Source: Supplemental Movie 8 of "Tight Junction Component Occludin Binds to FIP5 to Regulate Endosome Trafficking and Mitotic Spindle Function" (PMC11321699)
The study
The authors ask what the tight junction protein Occludin, and the RAB11 adaptor FIP5 (gene Fip5, also called Rab11fip5), do in mouse mammary epithelial cells, including during cell division.

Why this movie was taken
It is part of a test of Fip5 in dividing HC11 cells, a mouse mammary epithelial line. Cells carried a lentivirus expressing either a scrambled control shRNA (left panel, shScrb) or an shRNA against Fip5 (right panel, shFip5; Fip5 mRNA lowered by about 40%). The movie has no detailed caption; from the methods, green should be chromosomes (H2B-eGFP) and red should be microtubules (SPY650-tubulin live dye). A clock printed at the top runs from 00:00:00 to 01:00:00, read here as hours:minutes:seconds; about 21 distinct frames suggests one image every 3 min or so. A panel may be replaced by text when its sequence ends. No scale is given for the movie.

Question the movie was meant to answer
How do the chromosomes and spindle behave over time as a cell divides, and does this differ between control and Fip5-knockdown cells?

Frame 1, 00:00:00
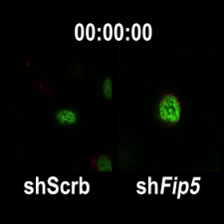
These HC11 mammary epithelial cells are about to divide: chromosomes, reported by H2B-eGFP, must condense, attach to a bipolar microtubule spindle, align and separate. Normally, two centrosomes move apart and organise the spindle once the nuclear envelope opens, and anaphase waits until kinetochores are properly attached. FIP5 links RAB11 to recycling-endosome traffic. In other cells RAB11 endosomes gather at spindle poles and help organise the spindle and orient it, so lowering Fip5 might disturb spindle assembly, chromosome alignment or the timing of division. With Fip5 mRNA down only about 40%, any defect could be partial.

Both featured cells appear to be in prophase. Their chromatin has condensed into coarse threads and clumps but still fills a smooth-edged, compact nuclear territory, suggesting that the envelope has not yet broken down; neighbouring nuclei in the control field are dimmer and more even, as expected of interphase. The dark gaps in the knockdown nucleus are probably nucleoli or spaces between condensing chromosomes. Tubulin dye forms only a weak rim around that nucleus, strongest along one side, and is barely detectable around the control nucleus, so neither cell shows a spindle yet. The knockdown nucleus is larger in this view, but one cell per condition cannot tie that to Fip5.

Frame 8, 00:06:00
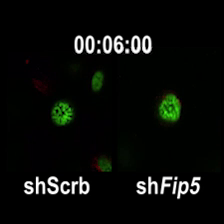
Both cells are still in prophase, with their chromosomes compacting inside what is probably still an intact nuclear envelope. The 3-minute view simply repeats the first image, so it cannot show whether either cell paused; the first real comparison is at 6 minutes. By then, H2B in the control cell resolves into short, thick, bright threads separated by clear dark gaps, with many threads at the rim of a round territory. This fits late prophase, when condensin-compacted chromosomes often lie against the envelope. The larger dark holes are probably nucleolar spaces.

The control nucleus also looks much larger and rounder, and a neighbouring interphase nucleus shifts and sharpens, so a change of focus or cell movement probably contributes; the jump cannot all be condensation. It also weakens the earlier size contrast, since the knockdown nucleus is now only modestly larger.

The knockdown nucleus changes less: its chromatin looks somewhat more threadlike, and tubulin remains a patchy rim, mostly along one end. Neither cell has a spindle, so no Fip5-dependent difference is evident yet.

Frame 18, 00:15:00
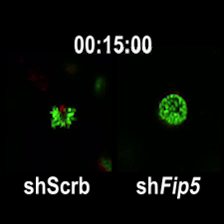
The control cell has entered prometaphase, while the knockdown cell remains in prophase. Between 6 and 9 minutes the control chromosomes lose their smooth outline and project irregularly, so the nuclear envelope has most likely broken down, giving microtubules access to kinetochores. By 12 minutes a notch opens in the chromosome mass, and at 15 minutes a bright tubulin focus sits in it, with fainter tubulin running inward between chromosomes. This is probably one spindle pole, with chromosomes arranged around the forming spindle, as in early prometaphase of other cells. A second pole is not evident; it may lie outside the focal plane.

The knockdown nucleus is dented on one side at 12 minutes, then rounds up and by 15 minutes is about half again as large in section as at 6. Its thickened chromosomes line a smooth rim around darker interior gaps, much as in the control at 6 minutes. Cell rounding, nuclear swelling or a shift of focus could each enlarge the section, but the smooth rim suggests an envelope that is still intact, with tubulin only faint outside it. The knockdown cell lags by roughly 9 minutes, but the two may have begun prophase at different times, so this is not yet evidence of a Fip5-dependent delay.

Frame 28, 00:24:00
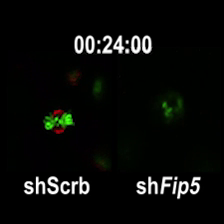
The control cell has built a bipolar spindle and is congressing its chromosomes. By 18 minutes a second tubulin focus appears opposite the first, confirming the pole that was missing at 15 minutes. The H2B masses flank the pole-to-pole axis instead of moving toward the poles, so this is not anaphase but probably an optical section through a ring of chromosomes around the spindle. By 21–24 minutes, tubulin arcs inward from both poles and chromosomes bridge the centre, consistent with kinetochore capture and motor-driven movement to the equator. The chromosomes tighten by about a fifth along the spindle axis while the poles stay the same distance apart, so although a few arms still project, the cell is at or close to metaphase by 24 minutes.

The knockdown nucleus condenses further and keeps enlarging to 18 minutes. At 21 minutes its territory shrinks by about a quarter and its thick chromosomes lose their smooth outline, suggesting envelope breakdown between 18 and 21 minutes, roughly 12 minutes after the control. Small tubulin spots touch the rim, but no spindle is evident. At 24 minutes most H2B signal disappears, probably because the cell rounded or moved out of focus; a spindle defect cannot be judged here.

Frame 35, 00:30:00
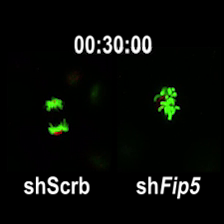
The control cell has entered anaphase, so its spindle checkpoint has evidently been satisfied. At 27 minutes H2B threads bow around a hollow centre and now reach almost from pole to pole, converging on tubulin at both ends, while the poles are barely farther apart. Sister chromatids are probably moving toward the poles before the spindle lengthens much. By 30 minutes two similar sets are fully separated, with arms trailing toward the equator as expected when kinetochores lead, and no chromatin visibly bridges the gap. In other cells APC/C-Cdc20 triggers this by releasing separase to cut cohesin.

The knockdown cell is still in prometaphase. Its H2B signal returns, supporting a focus change at 24 minutes. Chromosomes gather into an elongated, uneven cluster, with arms projecting and one curved chromosome beside tubulin on one flank. Roughly 9–12 minutes after envelope breakdown, the control had two visible poles; here only one side shows tubulin. That hints at slower spindle assembly, but the other pole may be out of focus.

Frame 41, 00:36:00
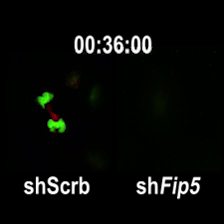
The control cell passes from anaphase into telophase and is probably undergoing cytokinesis. By 33 minutes its chromosome sets are slightly farther apart and joined by parallel tubulin bundles, the central spindle, which in other cells helps push the poles apart and position the furrow. By 36 minutes those bundles have narrowed into one stalk while the chromosome sets separate little further. An ingressing actomyosin ring probably gathered them, although the membrane is unlabelled. Polar tubulin fades as the spindle disassembles, and the chromatin masses lose their trailing arms and become smoother, suggesting compaction before nuclear reassembly.

At 33 minutes the knockdown cell has gathered its chromosomes into a narrower, still ragged plate, with strong tubulin on one flank and faint tubulin on the other. The spindle is therefore probably bipolar, weakening my earlier hint of slow assembly. One arm projects outward, so alignment looks incomplete 12–15 minutes after envelope breakdown, but the control was also uneven then. At 36 minutes the cell is probably out of focus again, hiding its stage.

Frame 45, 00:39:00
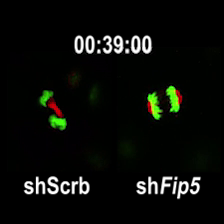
The knockdown cell has entered anaphase, so the roughly 40% loss of Fip5 mRNA did not stop it building a working bipolar spindle or satisfying the checkpoint. Two similar chromosome sets lie apart and nearly parallel, with arms trailing toward the equator and tubulin capping the outer face of each, as expected when kinetochore microtubules pull sisters to opposite poles. No lagging chromosome or bridge shows in this plane, so the projecting arm at 33 minutes left no visible segregation error. Anaphase began sometime after 33 minutes, about 12–21 minutes after envelope breakdown, against roughly 15–21 in the control. The knockdown's lag therefore probably reflects its later mitotic entry, and my hint of slow spindle assembly now has little support.

The control cell continues through telophase: its midzone microtubules form a denser, continuous stalk between chromatin masses that separate no further. Tighter bundling by the cleavage furrow is likely, although focus could add brightness. Its dimmer, smoother H2B may mark early decondensation.

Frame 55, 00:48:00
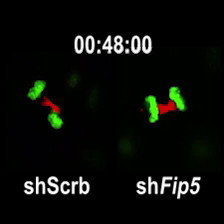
The knockdown cell moves from anaphase into telophase and is probably undergoing cytokinesis. By 42 minutes parallel tubulin bundles span the midzone while the polar caps weaken, and the chromosome arms have drawn in to leave smoother plates. The bundles then condense into a dense hourglass by 45 minutes and a narrower band by 48, consistent with a furrow gathering them. Meanwhile the chromosome sets move apart, their centres about a third farther separated at 48 than at 39 minutes, as expected when the spindle and then the cell lengthen. This is the control's sequence, so Fip5-depleted cells can build a working central spindle. The band is broader than the control stalk at a similar stage and meets one chromatin mass near its end as the plates tilt. That could reflect slower or uneven furrowing, but these chromosome plates are also roughly 1.4 times longer than the control's, so the midzone started wider; viewing angle and 3-minute sampling add uncertainty.

The control's daughter chromatin masses move farther apart and turn by 48 minutes. Their midzone remnant keeps its width and brightness but frays at one end and no longer touches one of them. The daughters are probably relaxing and spreading, still joined by an intercellular bridge; abscission cannot be judged without a membrane marker.

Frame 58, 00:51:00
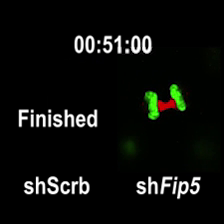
The knockdown cell is still in telophase, and its furrow has probably tightened a little. Its midzone microtubules now narrow at a central waist and flare toward both chromatin masses, a more symmetric shape than the skewed band at 48 minutes; this weakens my suggestion of uneven furrowing. The daughter chromatin masses have not moved farther apart. They remain bright, compact plates, although one is starting to thicken, so clear decondensation has not begun. Faint tubulin spots outside each plate are probably what remains of the spindle poles.

This cell is about 12–18 minutes past anaphase onset. Its waist is now nearly as narrow as the control stalk was 12–15 minutes after its own onset, and only the flared ends are clearly broader, where they meet longer plates. Any delay in gathering the midzone is therefore small, and a larger spindle could account for it.

The control sequence ends with "Finished", which presumably means the authors scored division as complete; at 48 minutes midzone microtubules still lay between its daughters, so this does not show abscission. The knockdown's later finish partly reflects its later envelope breakdown.

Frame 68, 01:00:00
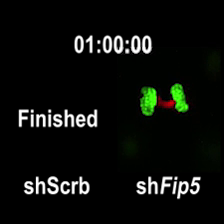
The knockdown cell is in late telophase, with its daughter nuclei probably re-forming around a narrow midzone. Both H2B plates thicken and become mottled, gaining about a third in area, one thicker than the other, consistent with early decondensation inside a rebuilding envelope, though rotation could also broaden them. The clear gap between the daughters barely widens, because the masses grow mostly outward as their centres move farther apart. The tubulin waist narrows little after 51 minutes; instead the band loses its broad, bright ends and dims, with about half of its tubulin signal gone between 54 and 60 minutes, especially beside the thicker daughter nucleus. Central spindle microtubules are probably being lost as a bridge forms, but abscission is not shown.

At 60 minutes this cell is about 39–42 minutes past envelope breakdown, matching the control at 48 minutes. The two midzones are by now similarly narrow, and the knockdown's is the dimmer, so midzone compaction has caught up. What still differs is the clear space between daughters, which had opened wider in the control during its last few minutes, as its chromatin masses moved apart and turned. Fip5 loss therefore spared segregation here, and any effect on late cytokinesis looks small. In other cells Rab11 and its adaptor FIP3 traffic into the furrow and midbody [PMC3310825], and Rab11/FIP5 endosomes travel to the site around the midbody where a lumen will form [PMC4976216], so an effect is plausible, but one cell per condition cannot establish it.

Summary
Both HC11 cells complete chromosome segregation. They condense their chromosomes, break down the nuclear envelope, build a spindle, separate the sisters and then compact the midzone microtubules. Both start in prophase. The control's envelope probably breaks down between 6 and 9 minutes; a tubulin focus appears among its chromosomes at 15 minutes and a second pole by 18. Its chromosomes are at or near metaphase by 24. Sisters begin to part at about 27 minutes and are clearly separated by 30. The midzone narrows to a stalk by 36, and the daughters move apart by 48 with midzone microtubules still between them, before "Finished" replaces the panel at 51.

The knockdown's nucleus enlarges to 18 minutes, and its envelope probably breaks down between 18 and 21. Its chromosomes form a ragged plate by 33, and separated sets with polar tubulin appear at 39. Midzone bundles span the gap at 42, gather into an hourglass by 45 and a narrow-waisted band by 51, then lose about half their tubulin signal between 54 and 60 as the chromatin masses thicken. In other cells, RAB11 endosomes support spindle poles and the cytokinetic bridge, but neither FIP5 nor RAB11 is imaged here.

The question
The movie answers the question partly. The control sequence is clear (15, 18, 30, 36 and 48 minutes). The knockdown cell also segregates two similar sets without visible bridges or laggards (39 minutes), and takes about 12–21 minutes from envelope breakdown to anaphase, against 15–21 in the control. Its overall lateness therefore comes mainly from later mitotic entry. After anaphase the two cells also behave much alike. The knockdown's midzone starts broader, but between longer chromosome plates, and its waist is close to control width by 12–18 minutes past onset. The centres of its chromosome sets move about 60% farther apart between 39 and 60 minutes, against about 45% in the control between 30 and 48. The remaining difference is the clear space between the daughters, about a third smaller in the knockdown 21–27 minutes past onset than in the control at a similar stage. Focus loss at 24 and 36 minutes hides key stages, knockdown is partial, no scale is given, and one cell per condition cannot establish an effect of Fip5.

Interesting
1. The knockdown cell stays in prophase for at least 15–18 minutes (the 3-minute view repeats the first), although its chromatin is already condensed at the start. Commitment to mitosis could be slower, or the two cells may simply have been caught at different points. Confidence is low. Test: time many cells from first condensation to envelope breakdown with a cyclin B1 reporter and a lamin marker.

2. The knockdown's prophase nucleus, chromosome plates and early midzone all look larger than the control's. The cell could be larger or carry extra chromosomes, as after an earlier failed division, or the magnification or section could differ. Confidence is low. Test: measure DNA content, chromosome number and 3D spindle size in many cells of each condition, with rescue by shRNA-resistant Fip5.

3. The clear space between the knockdown's daughters does not open as it does in the control's last few minutes. Daughter spreading could be slower, the chromatin masses may have grown or turned into the gap, or viewing angle could differ. Confidence is low. Test: 3D imaging with membrane, anillin and RAB11 markers through abscission.

4. One knockdown daughter's chromatin is thicker than its sister's at 60 minutes. Nuclear reassembly could be asynchronous, or one plate could be rotated. Confidence is low. Test: measure 3D chromatin volume and the timing of lamin and nuclear-import reporters in sister pairs from both conditions.

